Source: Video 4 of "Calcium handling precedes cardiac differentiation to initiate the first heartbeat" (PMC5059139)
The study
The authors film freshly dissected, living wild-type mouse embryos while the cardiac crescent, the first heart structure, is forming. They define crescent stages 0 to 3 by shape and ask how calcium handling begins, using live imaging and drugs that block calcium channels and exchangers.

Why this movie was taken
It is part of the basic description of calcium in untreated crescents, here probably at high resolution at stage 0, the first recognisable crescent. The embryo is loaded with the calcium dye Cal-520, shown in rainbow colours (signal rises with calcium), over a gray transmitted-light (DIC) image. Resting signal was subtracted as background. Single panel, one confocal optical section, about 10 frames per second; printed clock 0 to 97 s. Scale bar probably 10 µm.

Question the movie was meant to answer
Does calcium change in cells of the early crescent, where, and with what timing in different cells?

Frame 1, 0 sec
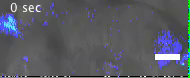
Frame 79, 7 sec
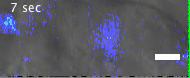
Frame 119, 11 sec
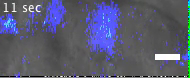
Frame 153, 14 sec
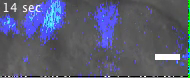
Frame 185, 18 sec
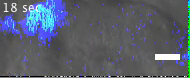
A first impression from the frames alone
Staggered firings may form four rounds of slow drift away from the tissue edge. My notes treat most cells as independent, but their onsets can be read as repeating rounds that start near the tissue edge. Round 1: the right-hand cell is already decaying at 0 s, then the low central patch rises (2-3 s), its upper part and flank (9 s), the second cell (10-13 s) and the neighbour (11-14 s, peak 22 s). Round 2: elongated cell (20 s), right-hand cell (24 s), slender cell (29 s), third cell (34 s). Round 3: elongated (46-47 s), right-hand (51 s), weak central signal (50-54 s), curved cell (55 s), second cell (55-59 s). Round 4: elongated (72-73 s), low central patch (76-78 s), upper central (85 s), flank (91 s), then silence. Each round covers roughly 15 to 55 µm at about 1-4 µm/s. That is too slow for electrical spread in well-coupled heart muscle, but could reflect a diffusible messenger, slow depolarisation or weak junctional coupling. Different cells take part each time, quiet gaps remain, the round 1 start is inferred, and I grouped the rounds after the fact, so chance is a serious alternative.

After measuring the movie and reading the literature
Slow calcium rounds from heart edge not established
In one film of a very young mouse heart, calcium rises spread slowly within two patches and two neighbouring cells flash as a pair in all three full cycles, but the idea that four rounds start at the tissue edge and drift inward is not established once each patch is counted once.

Before the mouse heart first beats, cells of the cardiac crescent raise their calcium in slow, separate events. The first reader proposed that these form four rounds starting near the tissue edge and drifting inward.

The claim's most direct tests came out against it or undecided. After the elongated cell fires, delay does not reliably grow with distance (p=0.09-0.55; p=0.06-0.88). Implied speeds vary at least sixfold. The space-time map has no net direction, although it detects an artificial drift. The elongated cell fires before the right-hand cell in 3 of 3 observed cycles, so the first step runs rightward. The other stage 0 embryo shows no common direction and no excess pairing, though that test would miss a drift with 3 s jitter. In Figure 2D the cells form a row under one outer surface; I infer that horizontal position is not depth from an edge.

In its favour, the onset times are right, and the authors' traces of four of these cells agree. The 19 events, split into four rounds, run right to left more than chance predicts, p=0.001; automatic detection agrees. But part of this comes from two patches, each counted as two or three events. Counted once, the order falls to p=0.03-0.21, and to 0.18-0.30 without the inferred event at time zero, before allowing for direction and rounds chosen after the fact.

What is seen is local. Signal creeps through the central patch at 2.0 and 0.7 µm/s and from the second cell to its neighbour at 2.1 µm/s, all leftward; later the second cell spreads rightward at 1.3 µm/s. So 3 of 4 episodes go left. The elongated and right-hand cells recur about every 26 s with a lag shrinking from 4.7 to 2.0 s. Chance gives three such followings with p=0.024, but two unlinked clocks of equal period give p=0.18, so even this pair is not shown to be coupled.

The source paper plots the pair and the spread within a cell (Figure 2D'-D''), calls the events asynchronous and speculates about a pacemaker cell. Figure 4 and Figure 2 supplements 1 and 3 add no cell-to-cell order. In fly discs, opened for comparison, intercellular waves run at 15 µm/s or more.

Untested: messenger, depolarisation, junctions, and whether a patch is one cell or several. A wider, minutes-long film with labelled membranes would decide.

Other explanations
1. A true tissue-scale slow drift by messenger or weak junctions, about 12%. For: p=0.001 on unmerged events, one direction only. Against: merging, lag-distance and space-time tests, second embryo. Mechanism untested.
2. Weak common timing without a travelling front (shared slow drive or pacing pair), about 13%. For: pair in 3 of 3 cycles, lags of other onsets mostly 4-18 s. Against: clustering not significant; only three observed cycles.
3. Imaging artefact (focus, display threshold), about 5%. For: thresholded, baseline-subtracted colour from one optical section makes dim onsets late. Against: no repeated frames, cell-shaped signals, and the authors' plotted traces match.

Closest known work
PMC5059139 (source, opened): nearest. Same cells and events; reports asynchronous oscillations, plots the recurring pair and spread within a cell. Left as new: only the measured spread in the centre and second-neighbour patches, if it crosses cells; no multi-cell rounds are reported.
PMC5317010 (opened): Drosophila imaginal discs show local spikes, intercellular waves and oscillations needing gap junctions. Same: spikes confined to neighbours alongside waves. Differs: tissue, and pouch waves at 15-18 µm/s (36 in the peripodial membrane), over seven times faster.
PMC4285868 (not opened): early mouse heart contraction imaging.
PMC4161048 (not opened): later zebrafish heart voltage and calcium maps.
Searches for the zebrafish first-heartbeat transition returned no paper on it.

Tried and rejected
Space-time asymmetry (null, control passed). Lag against distance (p=0.06-0.88). Phase clustering (p=0.08-0.15). Merging events, dropping the inferred start, adding omitted events (p=0.03-0.30). Automatic events (p<0.001-0.012 but sub-patches counted separately). Pair against chance (p=0.024 to 0.36 by null). Wide stage 0 film (null, weak power). Stage 1 and ESC movies judged unsuitable.

